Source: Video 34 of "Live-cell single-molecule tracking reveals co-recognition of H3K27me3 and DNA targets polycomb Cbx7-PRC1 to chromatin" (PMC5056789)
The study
The authors track single molecules of Polycomb Cbx proteins, subunits of the PRC1 complex, in living mouse embryonic stem cells. They use mutant proteins and knockout cells to ask what brings these proteins to chromatin.

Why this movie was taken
It is one of a set comparing full-length Cbx7 with altered versions. Wild-type (PGK12.1) mouse embryonic stem cells stably express HaloTag-Cbx7 lacking amino acids 66-83, which removes the AT-hook-like (ATL) motif, a short stretch rich in basic residues next to the chromodomain. Expression is at basal level, without doxycycline. The HaloTag is labelled sparsely with the dye JF549, so spots are meant to be single tagged molecules; green is a display colour. Single panel, inclined (HILO) illumination, one focal plane. This is the series for sorting molecules by mobility: 30 ms exposures without dark intervals, 500 frames, printed clock 0 to 14970 ms. Scale bar 2 µm. No nuclear outline or DNA marker is shown.

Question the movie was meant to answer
How do individual molecules of this Cbx7 variant move in the living cell, and what share of them stay in place or move?

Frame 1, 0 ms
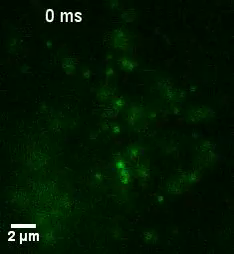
The system is Cbx7, the chromatin-reading subunit of a PRC1 complex, at work in mouse embryonic stem cells. In earlier work, its chromodomain recognises H3K27me3, the mark laid down by PRC2, the neighbouring ATL motif is thought to contact DNA through its basic residues, and the C-terminal Cbox joins Ring1b, the ubiquitin ligase core that helps silence developmental genes. Cbx7 normally alternates between searching the nucleoplasm and pausing on chromatin. This variant keeps the chromodomain and Cbox but lacks the ATL motif, so the experiment asks how much holding power remains without that DNA contact.

At the start, the labelled molecules already appear to be in mixed states. Some form compact spots, as expected if a molecule barely moved during the 30 ms exposure and was probably held on chromatin. Others are dim, broad patches, as expected from molecules diffusing several hundred nanometres per exposure, although molecules out of focus would blur too. A bright spot and an adjoining elongated patch lie within about 2 µm of each other. They may be several molecules sharing a Polycomb-rich region, but overlap by chance is possible. One frame cannot establish binding; persistence in place will. Without a nuclear outline, I cannot assign every spot to a nucleus.

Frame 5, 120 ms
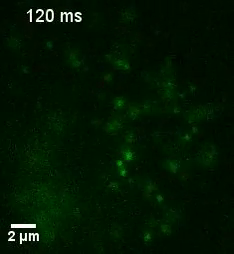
Over 120 ms, the ATL-less Cbx7 molecules sort into some that hold their place and others that keep moving, so losing this motif does not abolish confinement on this timescale. Compact spots above the central cluster, below it and at the far upper edge stay nearly in place across all five exposures, which supports chromatin holding, probably through the chromodomain, the Cbox–Ring1b link or both. This gives only a lower bound on dwell time.

The elongated patch noted earlier resolves into about three closely spaced spots. The lowest is missing from its position by 120 ms, through movement, release, blinking or bleaching. Just above, one compact spot lasts to about 90 ms, then gives way to a broad patch, as if a molecule had escaped into diffusion, though a second molecule could have replaced it. Many dimmer patches appear or vanish between exposures, as expected of molecules searching the nucleoplasm and crossing the thin focal plane.

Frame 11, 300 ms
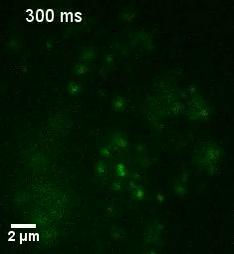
The two mobility classes now separate more clearly: some ATL-less Cbx7 molecules stay confined for at least 180 ms more while others move on. The adjoining pair in the central cluster and the molecule above it are present throughout. This strengthens the case for chromatin holding without the ATL motif, though not for the long dwell of a stable complex. The pair draws slightly closer, from about 0.75 to about 0.45 µm, which could be local chromatin motion or localisation error. Just below it, weak signal jumps by up to about 1.5 µm between exposures until 210 ms, then stays near one place from 240 to 300 ms, so either a searching molecule slowed there or a second one arrived.

Their former neighbour, which had blurred by 120 ms, seems to shift by up to about half a micrometre between exposures, fades, reappears and is gone by 300 ms, as expected of a mobile molecule, or several in succession. Below the cluster, a compact spot appears at 210 ms and remains nearby, drifting about 0.4 µm. It may be a searching molecule that slowed through weak chromatin contacts, but entry into the focal plane would look similar.

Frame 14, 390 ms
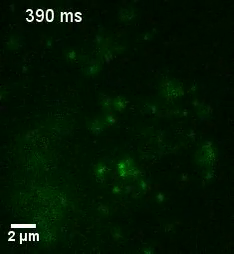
ATL-less Cbx7 molecules keep dividing between holding and searching, and this interval fits a middle class of slow movers. The central pair, its neighbour to one side, the molecule above and the weaker one below stay within a few tenths of a micrometre in all four exposures. The pair's hold now probably spans nearly 400 ms, and its spacing of about 0.5–0.6 µm shows no continued approach, so the earlier narrowing was probably jitter.

The spot that appeared below the cluster at 210 ms behaves differently: it dims and shifts by about 0.7 µm by 360 ms, as expected if weak contacts slowed it without holding it. A spot about 1 µm away at 390 ms could be the same molecule or another. Beside the pair, a broad patch replaces a nearby fading spot, perhaps a molecule diffusing past; nothing shows it binding. Spots gone after one or two exposures probably left focus, blinked or bleached, so they do not measure unbinding.

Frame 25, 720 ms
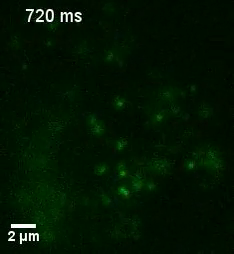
ATL-less Cbx7 now shows both lasting confinement and a possible capture event. The central pair, its neighbour to one side and the molecule above all keep their places, extending the pair's hold to roughly 700 ms. Its upper member dims by the end, which bleaching, a focus change or departure could explain. Confinement this long fits chromatin engagement better than slow free diffusion, so the chromodomain and Cbox–Ring1b link are probably enough for some sub-second holding.

About 1.5 µm below the pair, a broad patch at 450 ms gives way by 510 ms to a compact spot that stays nearby through 720 ms. A searching molecule was probably caught on chromatin, although a second molecule entering focus is possible. Another molecule nearby stays compact from 540 to 660 ms, then blurs, as if its hold loosened. Farther to the side, a molecule that had lingered since 390 ms leaves its position by 720 ms. Broad patches still come and go, so searching continues alongside holding.

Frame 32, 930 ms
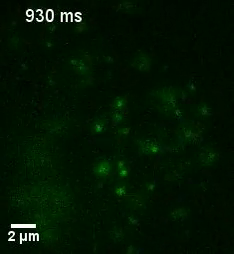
ATL-less Cbx7 is still partly held on chromatin. The central pair, its neighbour to one side and the molecule above stay in place, so the pair's confinement now spans about 900 ms if the same molecules are present. The pair's upper member is clear again by 840 ms, so its earlier dimming was probably blinking or focus rather than bleaching or lasting release. The molecule that seemed captured at 510 ms remains nearby, but repeatedly spreads or splits into two spots, suggesting local movement or a second molecule.

A compact spot about 3 µm from the pair is present by 840 ms and holds through 930 ms. A broad patch beside it at 870 ms sharpens into a second spot roughly half a micrometre away at 900 ms, then blurs. This fits a searching molecule pausing briefly near a bound one, though it does not show recruitment. Meanwhile, a compact molecule farther to the side is lost between 780 and 840 ms through release, bleaching or leaving focus.

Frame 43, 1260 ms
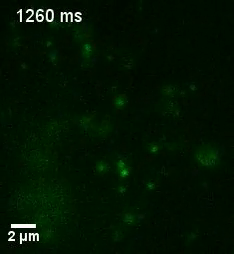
ATL-less Cbx7 still shows both firm holding and loss of hold. The central pair, its neighbour to one side and the molecule above keep their places, so the pair's confinement now approaches 1.2 s if the molecules are unchanged. The compact spot about 3 µm from the pair also persists, for at least 420 ms since 840 ms.

Below the pair, one weak molecule stays put while a brighter spot separates by 990 ms and others appear farther away by 1140 ms. The earlier spreading at this site was therefore probably a second, mobile molecule beside a held one. About 2.5 µm to the side of the pair, a faint spot present since about 720 ms has stayed within about 0.15 µm. Signal around it broadens at 990 ms, when a second spot lies about 0.7 µm away, and the original one is brighter from 1080 ms. This fits another molecule passing a held one that then lay nearer focus, rather than a new capture.

Above the neighbour, a molecule held through 1140 ms is replaced by diffuse patches by 1200 ms, suggesting release into the searching pool, although bleaching and passing molecules could look the same.

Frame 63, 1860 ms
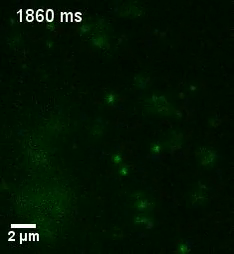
ATL-less Cbx7 holds on chromatin at a few sites for more than a second while other holds end and new ones form. The pair's lower member stays within about 0.1 µm of its site, extending its apparent hold to nearly 1.9 s if it is one molecule. The spot 3 µm away has likewise persisted for about 1 s since 840 ms, so the remaining chromodomain and Cbox probably provide more than sub-second holding.

The pair's upper member is missing by 1320 ms, through release or bleaching. Its neighbour to the side keeps its site through 1470 ms and has faded away by 1530 ms. About 1.4 µm away, dim signal seen while the neighbour was still in place becomes a compact spot at 1500 ms, so this is probably another molecule. It shifts about 1 µm by 1590 ms and blurs at 1650 ms. From 1680 ms a spot lies close to the surviving pair member, compact by 1770 ms, which fits a short search followed by another stop, although a newcomer is possible.

The held molecule to the other side shifts half a micrometre, stays put from 1350 to 1650 ms, then is lost by 1710 ms. The molecule far above the pair holds its place until about 1.75 s, then shifts by about 0.8 µm, so its hold has loosened or another molecule has replaced it.

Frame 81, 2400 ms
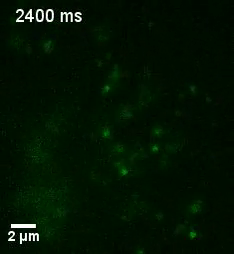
ATL-less Cbx7 now shows a few long holds among many brief stops. The pair's lower member and the spot 3 µm away both stay within about 0.1 µm of their sites, taking their apparent holds to about 2.4 and 1.6 s. A weaker molecule to the side also keeps its place for the whole 540 ms. Chromatin engagement without the ATL motif can therefore probably last seconds, although this does not show how often it does.

The molecule that appeared beside the lower member by 1770 ms is gone by 1950 ms, so any rebinding was brief. Another signal sits about 0.6 µm from the survivor at 2310 ms, then weakens; a Polycomb-rich neighbourhood might draw repeat visits, but chance could too.

The molecule above the pair apparently moves 0.8 µm, then 1.4 µm, pauses at 2040–2130 ms, and by 2220 ms is replaced by a nearby streak. This fits a searching molecule stopping briefly on chromatin, though successive molecules could mimic it.

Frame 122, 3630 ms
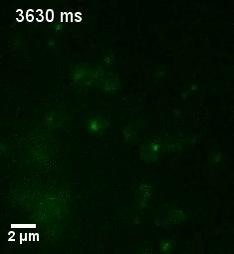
ATL-less Cbx7 keeps one site occupied for several seconds while a second long hold ends and new, shorter stops form. The molecule 3 µm from the pair's former site stays within about 0.1 µm of its position, stretching its apparent hold to about 2.8 s. The pair's lower member is present through 2790 ms but gone by 2820 ms, through unbinding, bleaching or leaving focus.

Above the former pair, a compact spot flashes at 2610 ms, is blurred or absent until 2730 ms, and is then compact near the same place from 2760 to 3060 ms, wandering by up to about half a micrometre. This fits a loose hold of about 300 ms rather than firm binding; another molecule then stops about 1.4 µm away from 3150 to 3210 ms. Mobile molecules also pass within about 1 µm of the long-held one without staying.

Positions visited so far trace a sharply bounded area, probably the nucleus. The long-held molecule and the pair lie well inside it, but the weak molecule to the side sits at its border, so its persistence is poorer evidence of chromatin holding. Seconds-long holding therefore survives loss of the ATL motif, but probably for a minority; these few molecules do not give the bound share.

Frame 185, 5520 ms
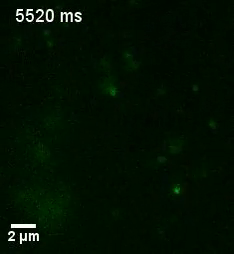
ATL-less Cbx7 makes new stops of about half a second to a second, and most end within this interval. The two brightest compact spots at 3630 ms are gone from their sites by 3960 ms, when others have appeared elsewhere. One of these stays within about 0.1 µm from 3840 to 4950 ms, a hold of 1.1 s. Broader signal then lingers about half a micrometre away to 5400 ms, and compact signal lies about 0.8–1 µm off from 5460 through 5520 ms. This fits loosening and a nearby re-catch, but that last place already carried a dim, broad signal, so another molecule there is equally likely.

A molecule below it holds from 3840 to 4830 ms. Short-lived spots then appear up to 1.6 µm away, one briefly within 0.4 µm at 4980 ms, and none remains by 5010 ms. Its neighbour, just over 1 µm off, stays for about half a second and is lost by 4260 ms. All three lie well inside the area that mobile molecules visit, probably the nucleus, so they are good candidates for chromatin holding.

Two dim spots, near the upper edge and off to one side, keep the sites they have had since the start, about 5.5 s. They sit at or beyond the border of that area, so stray dye outside the nucleus is a serious alternative. The bright spot new at 5520 ms is too brief to call bound.

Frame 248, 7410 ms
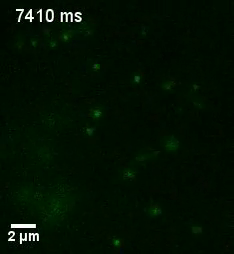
ATL-less Cbx7 still forms new holds on top of a few multi-second ones, but the longest are not clearly nuclear. Near the lower edge, a spot present from 6360 ms stays within about 0.4 µm through 7410 ms. One lying about 0.7 µm away at 6150 ms could be the same molecule before capture. Near the upper edge, one weak spot is new at 6750 ms and keeps its place, while its dimmer neighbour and the dim spot off to the side have hardly left their sites since the start, about 7.4 s. Molecules that stay this long at or beyond the border of the area others visit could be dye stuck outside the nucleus rather than Cbx7 on chromatin.

Most bright spots are far more transient: the one new at 5520 ms is gone in the next exposure, so it was a passing molecule or a flash of one in focus. Two neighbours at 7080 ms are off their sites by 7410 ms, when other spots lie 1.5–2 µm away, so I cannot link them.

Within that area, one broad patch stays in place for all 1.9 s, and another for about 1.6 s. Breadth alone therefore does not show diffusion: these are probably confined but out-of-focus molecules, or sites visited repeatedly.

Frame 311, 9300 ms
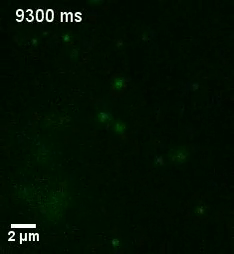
ATL-less Cbx7 now splits sharply: stops inside the area that mobile molecules visit, probably the nucleus, last about a second or less, while the longest occupancies sit at its border or beyond it. The spot at the lower edge keeps its place, reaching about 2.9 s since 6360 ms, and one upper-edge spot reaches about 2.5 s. The dim side spot stays at its site, now about 9.3 s since the start. A brighter upper-edge spot goes missing between about 7770 and 8190 ms, then stays from 8220 ms, which fits blinking or reoccupation. The dim upper-edge spot present since the start is lost after 7470 ms. Stable chromatin complexes could explain the lower-edge site, but dye stuck outside the nucleus is likelier for those beyond the border.

Further inside, a broad, confined signal holds through 8610 ms, then is lost by 8670 ms. That fits a confined molecule being released or bleached. A central neighbourhood is occupied within about half a micrometre from about 7600 to 8670 ms, empty at 9000 ms and occupied again at 9300 ms, so a hold of about 1 s and a later visit are plausible. Other bright spots lie 1.5–2 µm from earlier ones and cannot be linked.

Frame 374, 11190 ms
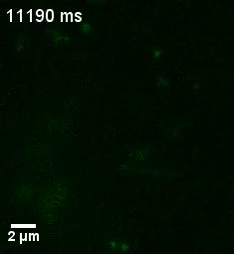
ATL-less Cbx7 still pairs rare long holds with brief stops, and the interior now turns over almost completely. The three bright spots nearest the centre at 9300 ms are gone by 9600 ms. A broader signal recurs at one of those sites at 10260 ms, then is lost by 10560 ms, so a repeat visit or blinking is likelier than continuous holding. Most others are broad, shifting patches, as expected of searching molecules.

About 4 µm from the dim side spot, a molecule moves half a micrometre in 60 ms, then stays put from 10380 through 11190 ms, so it was probably caught on chromatin for at least 0.8 s. Near the lower edge, another holds within about 0.1 µm from 10050 to 10860 ms. By 11190 ms a spot lies 2 µm away, about 1 µm from the long-lived one; I cannot link them.

The long-lived lower-edge site reaches about 4.8 s and the dim side site about 11.2 s, while one upper-edge spot is lost after 10440 ms, 3.7 s in all, and its brighter neighbour reaches about 3 s. The lower-edge spot drifts about 0.3 µm while the side spot hardly moves, which fits local chromatin motion rather than stage drift but does not exclude stray dye.

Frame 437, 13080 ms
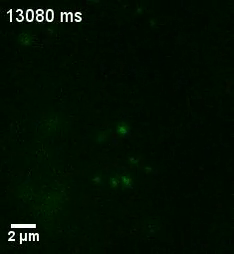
The longest occupancies in the ATL-less Cbx7 movie now end, while new stops gather nearer the centre. The lower-edge spot is last seen at 11370 ms after about 5.0 s, the dim side spot at 11700 ms after nearly 11.7 s, and the brighter upper-edge spot at 12180 ms after about 4 s. Release or bleaching would explain each loss. Stray dye bleaches too, so these endings do not prove the molecules were on chromatin, and the side and upper-edge sites lie at or beyond the border of the area others visit.

The compact spot that began about 4 µm from the side site at 10380 ms stays put through 11970 ms, a hold of about 1.6 s, then is lost. In the central region, one site stays occupied in every exposure from 12030 to 13080 ms, creeping about 0.6 µm. That fits a loosely held molecule or one riding on moving chromatin, though successive visitors could mimic it.

About 3.4 µm from it, the brightest molecule appears at 12840 ms and then keeps its place to 13080 ms, a new hold well inside the nucleus-like area. By then several compact spots lie within about 4 µm, but most of the others have changed position between exposures, so they look like searching or briefly stopping molecules.

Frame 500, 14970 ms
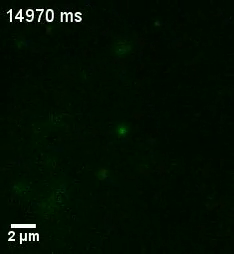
ATL-less Cbx7 ends the movie as it began, with a few molecules held while most keep moving. The brightest central molecule stays within about 0.25 µm for the full 1.9 s, a hold of about 2.1 s since 12840 ms and still intact at the end. It lies well inside the area that mobile molecules visit, so it is stronger evidence of chromatin holding without the ATL motif than the long occupancies at the border. Passing molecules probably make the extra signal beside it at 13380 and 14340 ms. A compact upper-edge spot also keeps its place to within about 0.4 µm.

The other compact spots below the central molecule mostly vanish or shift by 13380 ms, as expected of brief stops and continued searching. Farther up, a broad patch stays put from 13710 ms, probably a confined molecule out of focus. A spot about 2.5 µm to its side lasts about 1 s, then is lost by 14970 ms through release, bleaching or a focus change.

The remaining chromodomain and Cbox therefore probably support seconds-long holding for a minority. Measuring the bound share, or what the ATL motif adds, needs pooled tracks and full-length Cbx7.

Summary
Cbx7 in PRC1 searches the nucleoplasm and pauses on chromatin. In other work, its chromodomain reads H3K27me3, its Cbox joins Ring1b, and the chromodomain and ATL motif together bind DNA (PMC5621756); here the ATL motif is gone. Even so, some molecules stayed confined. A central pair held together from 0 ms until its upper member was lost by 1320 ms; the lower lasted to 2790 ms. Another site stayed occupied from 840 to 3660 ms, and a central molecule held from 12840 to 14970 ms. Shorter stops lasted about 0.3–1.6 s. Other signals spread, shifted or vanished between exposures, as expected of searching molecules, though focus, blinking and bleaching contributed. Positions visited over the movie trace a sharply bounded area, probably the nucleus, and these seconds-long holds lie inside it. The longest occupancies, about 11.7, 7.5 and 5.0 s, sit at its border or beyond it and could be stray dye. Detectable molecules fell about fivefold, probably largely through bleaching: histone H2A, which stays on chromatin, disappears similarly in its companion movie. The sparse ending therefore does not show that chromatin holding weakened.

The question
Partly answered. Molecules of this variant range from nearly stationary, through slow and loosely confined, to mobile. The exposures from 0 to 390 ms show coexisting confined and shifting spots best; 840–2790 ms shows seconds-long confinement, and 12840–14970 ms shows it again. The share is only roughly constrained. Inside the bounded area, about a third of compact spots seen belonged to runs confined for at least 0.3 s and about a fifth to runs of at least 1 s. This is a share of detections, not molecules, and probably too high, because fast molecules blur and escape detection. Measured alike over whole fields, runs of at least 0.3 s made up about 40% here, about half for full-length Cbx7, 26–36% for Cbx7 lacking both chromodomain and ATL motif, and over 80% for H2A. With one cell each and different labelling densities, this does not establish the ATL motif's contribution. Published bound shares of full-length Cbx7 in these cells are themselves about 40% (PMC5970213) or 18% (PMC7873255). A firm answer needs fitted displacements from many cells.

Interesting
1. Holding times seem broad, from a few exposures to seconds. Brief stops could be chromatin sampling and longer ones engagement of H3K27me3 or PRC1; in other work full-length Cbx7 also splits into transiently and stably bound molecules (PMC5970213). Confidence is low to moderate, given bleaching. Imaging with dark intervals, plus chromodomain or Cbox mutants in this variant and cells lacking PRC2 activity, would separate these.

2. Some neighbourhoods are occupied again after gaps, including a central one empty at 9000 ms and occupied at 9300 ms. They could be Polycomb-rich regions that recapture molecules, but blinking or chance could explain it. Confidence is low. Label Ring1b or H3K27me3 in a second channel and compare revisits with randomised positions.

3. Some holds creep or appear to loosen: one site moved about 0.6 µm from 12030 to 13080 ms, and another molecule blurred about half a micrometre from its site after a 1.1 s hold ending at 4950 ms. This could be chromatin motion or hopping between weak contacts. Confidence is low. Track Cbx7 alongside labelled chromatin loci, using sparser labelling.

